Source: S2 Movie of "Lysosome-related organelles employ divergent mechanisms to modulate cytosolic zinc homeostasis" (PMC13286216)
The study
Gut granules are lysosome-related organelles of C. elegans intestinal cells that store zinc. The authors vary dietary zinc and use live imaging and genetics to ask how these granules and their zinc transporters respond.

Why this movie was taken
It is the high-zinc (200 μM) member of a pair; S1 Movie is the 0 μM zinc condition. Live, levamisole-treated worms were imaged in the intestine by spinning-disk confocal microscopy (100× oil objective). Worms in the zinc protocol were moved at L4 to zinc-supplemented plates for 24 h. Green should be CDF-2, a zinc transporter of the gut granule membrane, tagged at its own gene with mNeonGreen; magenta should be Nile Red, a fed dye used as a gut granule marker (colours inferred from the text, not labelled in the frames). Single merged panel, strongly magnified. Printed clock 0 to 38 s, 20 frames, so about 2 s apart. No scale bar is visible in the two frames checked.

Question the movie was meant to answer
How do CDF-2-labelled structures behave over time, relative to Nile Red-labelled ones, in worms kept on high zinc?

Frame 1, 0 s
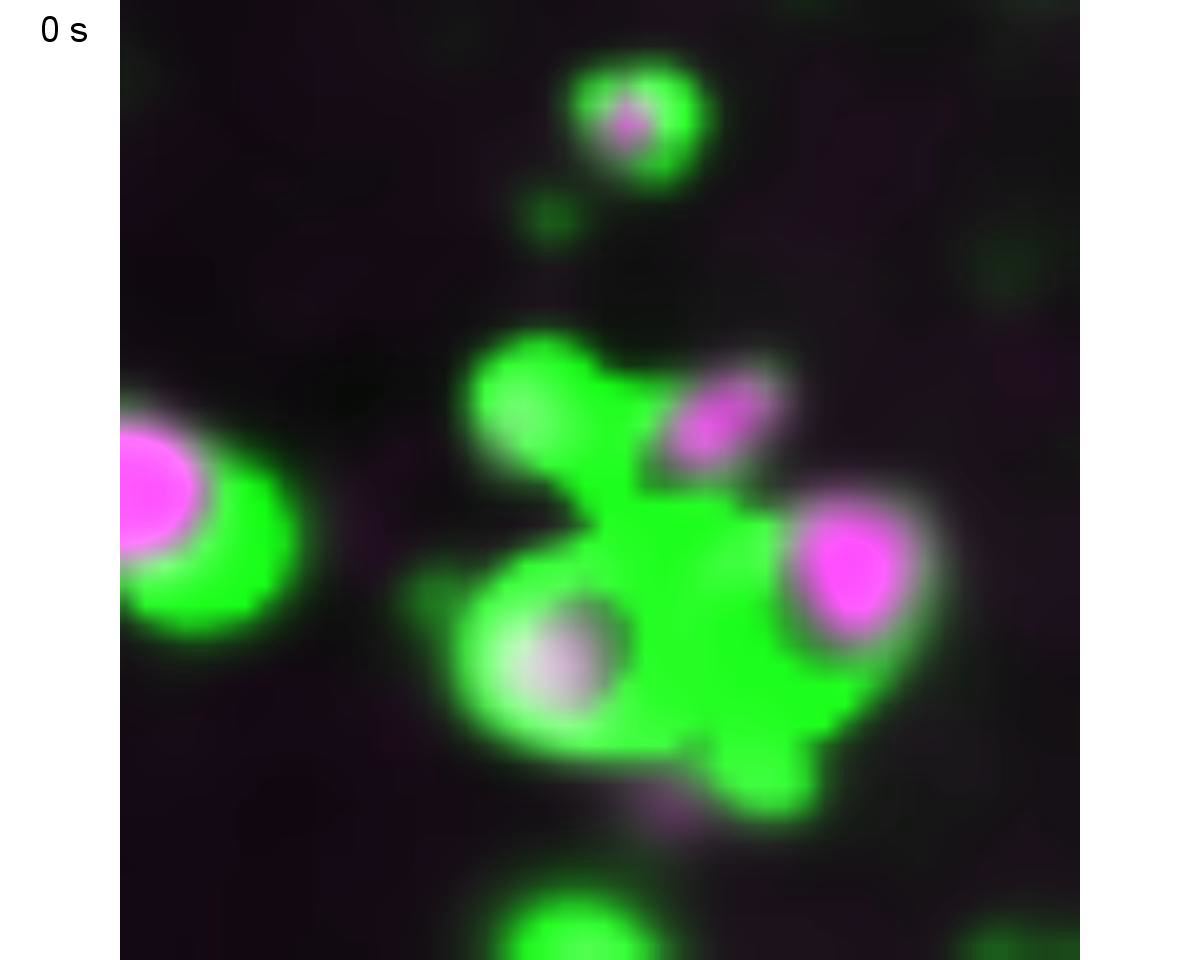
The C. elegans intestinal cell stores surplus zinc in gut granules, lysosome-related organelles whose membrane transporter CDF-2 moves zinc from the cytosol into the lumen. In earlier work, excess zinc activated the nuclear receptor HIZR-1, which raised cdf-2 transcription, and granules became bilobed: an acidified, LysoTracker-positive compartment joined to a swollen, non-acidic "expansion compartment". CDF-2 lies on both membranes, but ZIPT-2.3, which releases stored zinc when supply falls, is kept to the acidified one, so swelling should tip the balance toward storage [PMC13692797, PMC13160143]. This movie asks how CDF-2 structures behave over seconds beside Nile Red compartments after a day on high zinc; levamisole stills the body muscles, so granule motion should mostly arise inside the cell.

At the start, the granules are already partitioned. CDF-2 is brightest in a large cluster of connected-looking lobes. Nile Red is bright in three pockets: two project from the cluster's edge, each bounded outside by a thinner CDF-2 rim, and one sits inside a lobe. Fainter Nile Red domains lie in the upper lobe and beneath the cluster. CDF-2 around the pockets fits its known place on both compartments. A neighbouring granule pairs one Nile Red domain with one CDF-2 domain, resembling the bilobed form, and a small granule has CDF-2 around a Nile Red core. Faint CDF-2 puncta nearby could be small vesicles or out-of-focus granules. The cluster is probably several granules touching or fusing, but its CDF-2 signal is too bright to resolve membranes between lobes, so one frame cannot decide.

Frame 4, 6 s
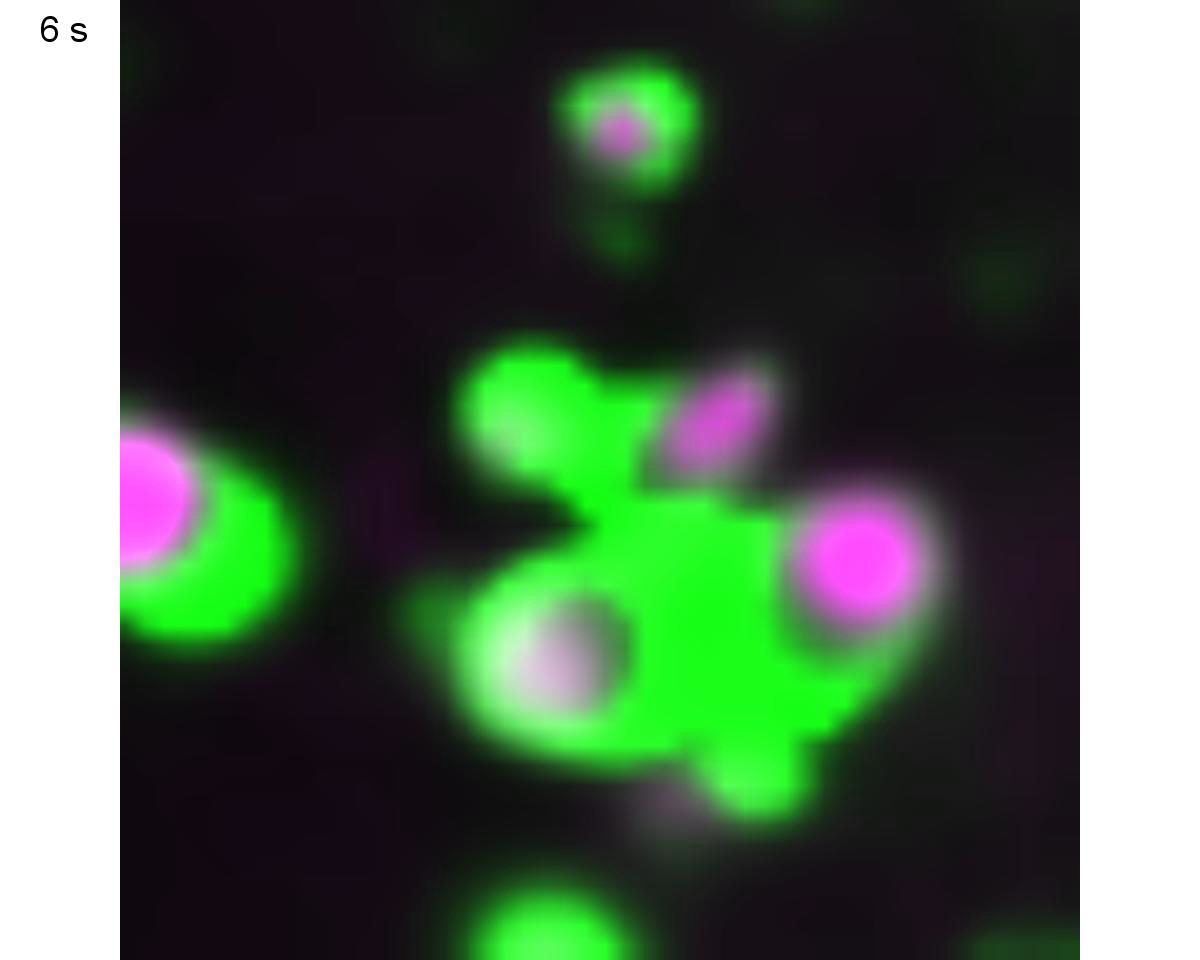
The large CDF-2 cluster holds together while the small CDF-2 body beside the small granule moves independently. This faint punctum stays on one flank of the granule until 4 s, edging closer, then by 6 s lies directly beneath it, a shift of about half the granule's width in 2 s, and a faint smear joins the two. The granule itself barely shifts, so the punctum is probably a separate vesicle or small granule, moved by a motor or by diffusion along a tether. One step cannot tell these apart, and with 2 s sampling a different punctum could have replaced it. Contact or fusion is not shown.

In the cluster, the lobes and narrow necks persist and the Nile Red pockets stay distinct, which favours attached compartments over chance passing contacts, though it does not prove shared membrane or lumen. The pocket at the cluster's far edge becomes rounder by 4 s without spreading into the CDF-2 lobe; it may be relaxing in shape, or rotating or shifting in focus. No lobe visibly merges or splits.

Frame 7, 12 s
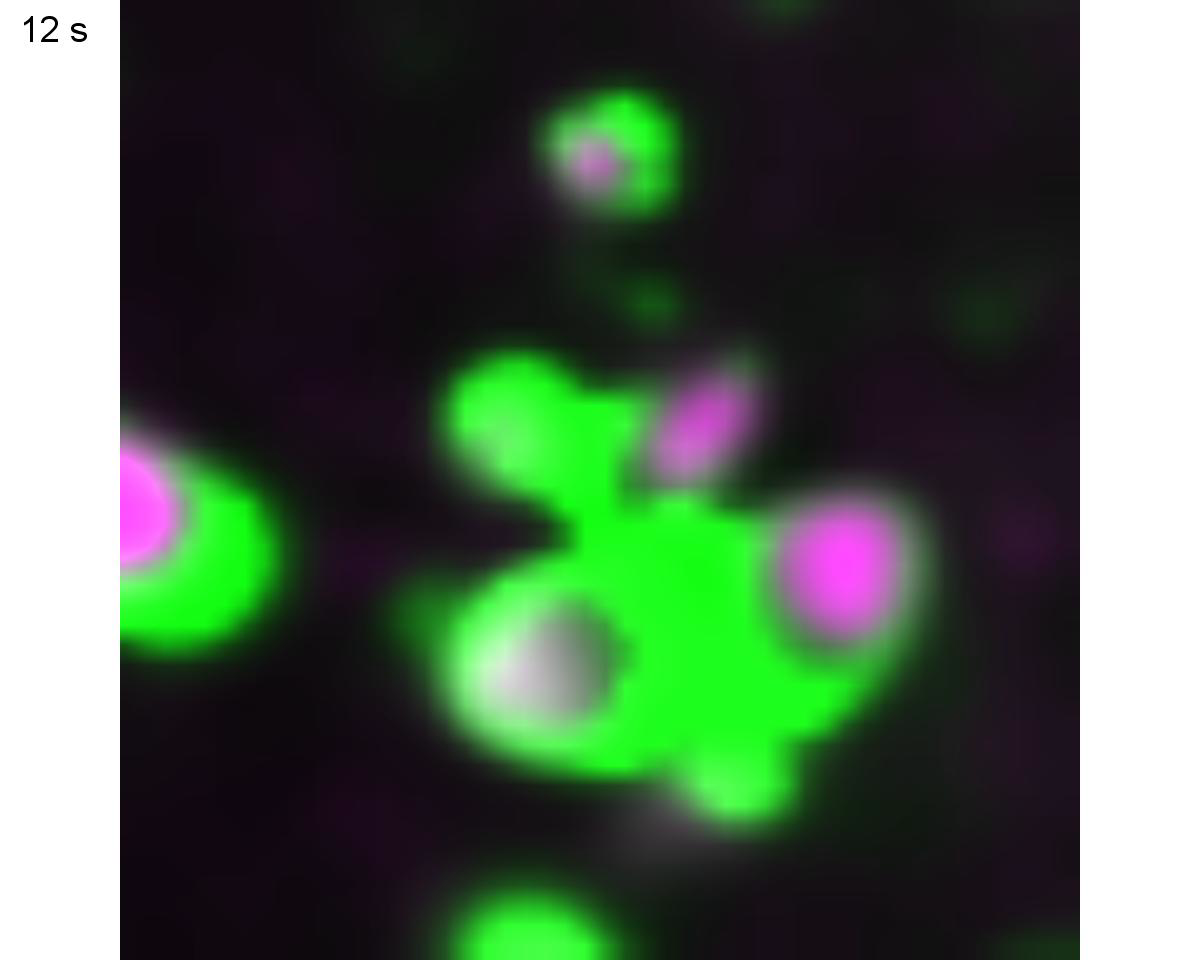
The faint CDF-2 body travels away from the small granule toward the large cluster, so their closeness at 6 s did not lead to fusion. It advances in similar steps over each 2 s interval, leaving a clear gap behind it, while the cluster and neighbouring granules drift slightly together in another direction. Persistent independent movement makes motor transport along the cytoskeleton more likely, though diffusion remains possible over so few steps. A dim haze trails back toward the granule; it could be a thin tubule or a second vesicle, so a budding origin is only a guess. The body has not reached the cluster.

The small granule also edges toward the cluster, its Nile Red core now off-centre within an uneven CDF-2 rim, perhaps because it is turning. In the cluster, necks and lobes persist. The far-edge Nile Red pocket lengthens again, so its earlier rounding was probably reversible deformation or tilt, not lasting remodelling. No transfer of CDF-2 or Nile Red between compartments is evident.

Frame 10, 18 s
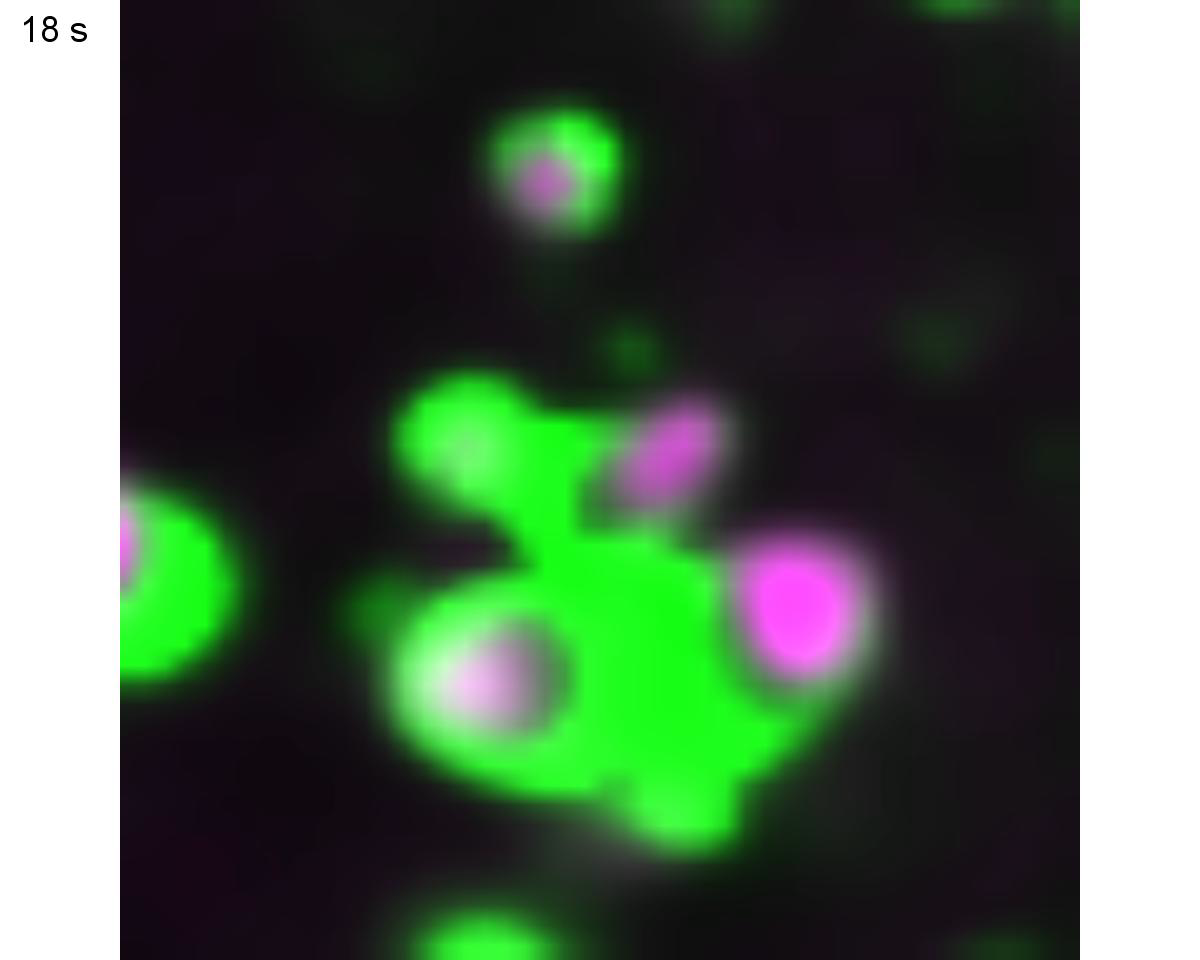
The gut granules now travel mostly as one field, but the cluster also turns slightly within it. The cluster, its neighbours and the small granule shift together in the same general direction, so this is probably drift of the intestine or worm rather than separate transport of each granule. Between 12 and 16 s the cluster swings by a few degrees, its lower lobes travelling a little farther than its upper ones, with necks intact; it behaves as a linked, pliable body.

Against that drift, the faint CDF-2 body pauses, makes its second-largest step between 14 and 16 s, then keeps pace with the cluster without touching it. Stop-and-go movement fits intermittent motor pulling or a loose tether, and weakens the earlier case for steady motor transport. The haze behind it has faded, so a lasting tubule back to the small granule looks unlikely.

Nile Red in the pocket enclosed by CDF-2, on the side toward the cluster's outer rim, had dimmed by about a tenth at 12 to 14 s and now returns to its earlier level. The pocket is probably turning or moving in and out of focus; net dye entry is not supported, and no neighbouring pocket visibly empties. The slender Nile Red pocket tilts and swings back, so the compartments flex without visibly merging or splitting.

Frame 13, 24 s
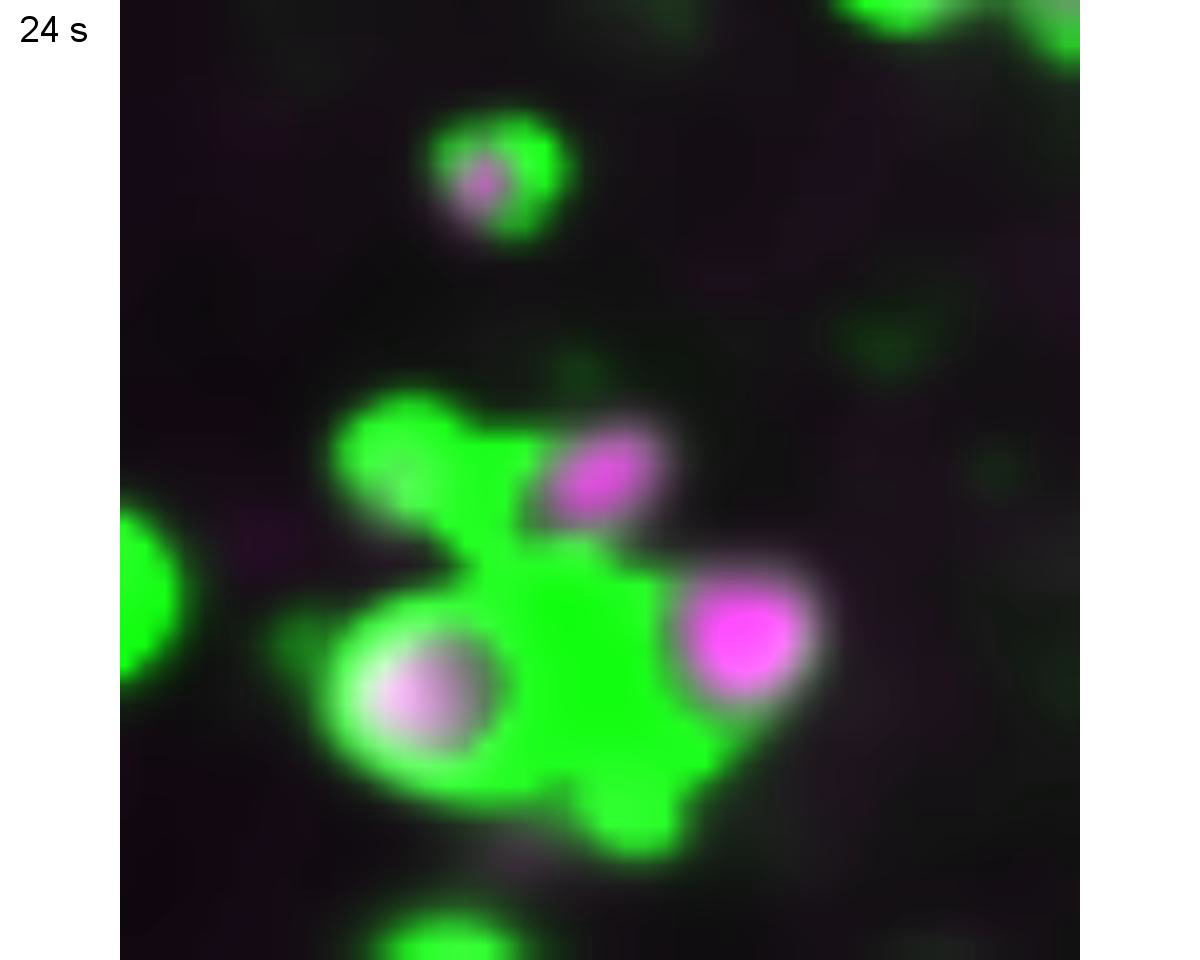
The gut granules keep their compartments distinct while the intestine, or the whole worm, probably continues to drift. The cluster, small granule and neighbouring granules travel together, and more CDF-2-positive granules enter at the field's edge. Within the cluster, the lobes and necks persist, with no visible merger or split.

The far-edge Nile Red pocket, elongated at 18 s, rounds up by 24 s without spreading into CDF-2 territory, repeating its earlier reversible change. The slender pocket again rocks back and forth. Nile Red in the enclosed pocket fades at 20 s and then recovers, so its earlier brightening now looks more like tilt or focus than dye entry.

In the small granule, CDF-2 forms a crescent with Nile Red at its open side. This may be a tilted two-compartment granule rather than a complete shell around a core. The faint CDF-2 body moves with the cluster and dims, giving no new sign of active transport; it is probably leaving focus, and fusion is not shown.

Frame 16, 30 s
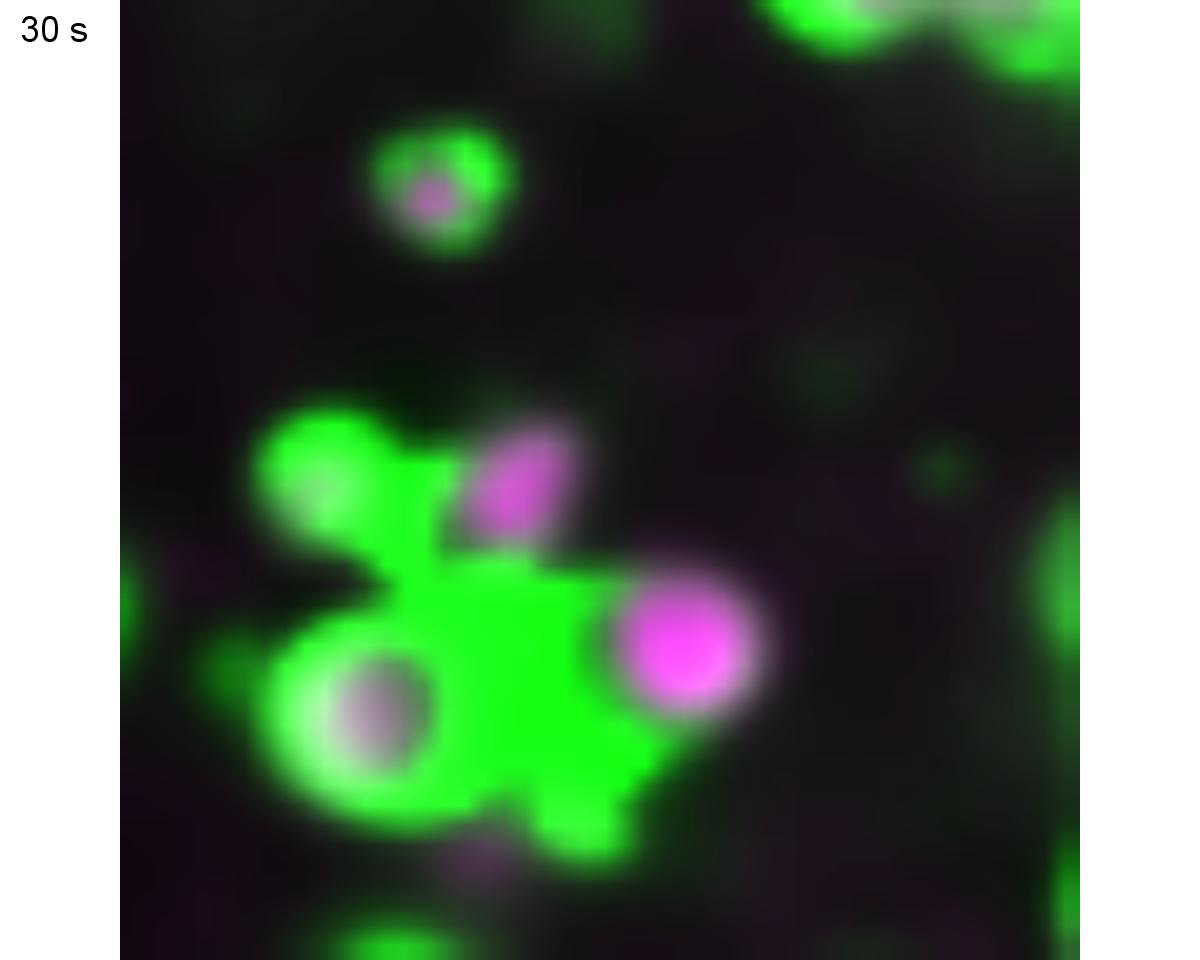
The granule cluster turns slightly as one body while the tissue drift continues, undoing the swing it made between 12 and 16 s. Its upper lobes travel about half as far again as its lower ones, and the slender Nile Red pocket swings more upright. Shared turning strengthens the case that these compartments are physically attached, though it still does not show that their lumens connect. The lowest CDF-2 lobe flattens into the cluster at 26 s and stands out again by 30 s, so this was not a merger.

Nile Red in the enclosed pocket dims by about a quarter to a low at 28 s and has begun to recover by 30 s, while the pocket stays CDF-2-poor inside an intact CDF-2 surround. The slender pocket and the small granule's core dim at the same moment and the faint domain beneath the cluster brightens, so a brief focus shift is much likelier than dye release from one pocket. The far-edge pocket stretches again, most at 28 s, and rounds up by 30 s.

In the small granule, CDF-2 again nearly encircles the Nile Red core, so the crescent at 24 s was probably one view of a turning, uneven shell. The faint CDF-2 body keeps its place just off the cluster until 26 s, cannot be picked out at 28 s, and at 30 s a dim CDF-2 bump sits against the cluster's margin near that place. This may be the body drawn up against the cluster; docking, fusion and a focus change cannot be separated.

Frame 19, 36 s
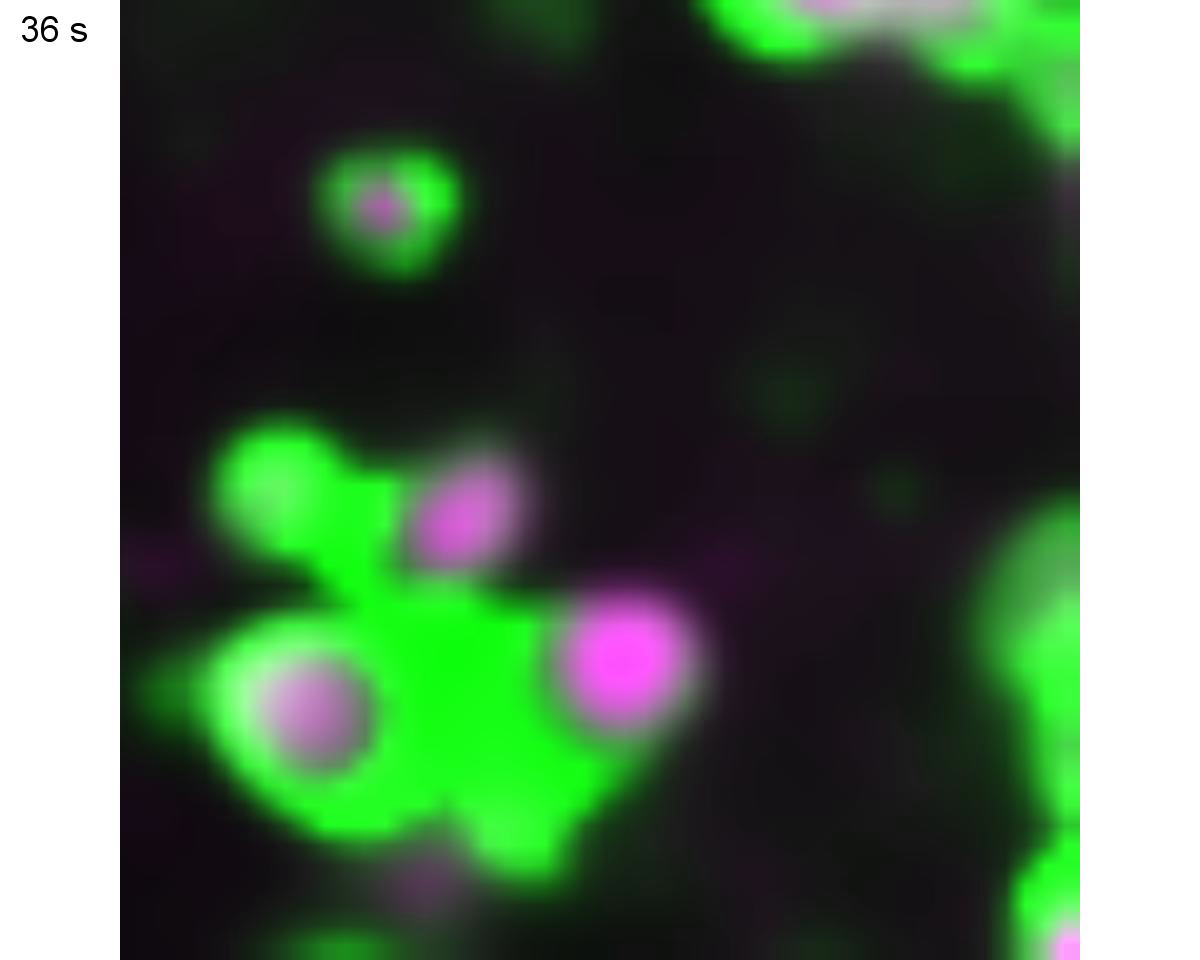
The attached granule compartments rock back together between 34 and 36 s, reversing the latest turn while tissue drift carries the whole field. The cluster's lower lobes now travel farther than its upper ones, and the slender Nile Red pocket tilts back from upright. This reversal fits a linked, flexible assembly jostled by its surroundings better than sustained motor-driven rotation, though the source of the force is not visible.

Nile Red in the enclosed pocket brightens at 32 s toward the outer rim, dips again at 34 s, then fills the pocket more evenly by 36 s while the CDF-2 surround stays intact. Repeated dimming and recovery further weakens dye release and uptake as explanations. The far-edge pocket stays fairly round, and Nile Red sits more centrally in the small granule, again consistent with turning.

The dim CDF-2 bump on the cluster's margin is still there at 32 s and gone by 34 s, and the CDF-2 rim around the adjoining slender pocket then brightens modestly. That order would suit a small carrier merging with the cluster, but no membrane joining is seen, and tilt or focus could produce both changes.

The lowest CDF-2 lobe's notch softens by 36 s, but it has flattened and reappeared before, so this is not yet a merger. Drift brings in more lobed CDF-2 granules, one with a Nile Red domain, suggesting that the partitioned form is not unique to this cluster.

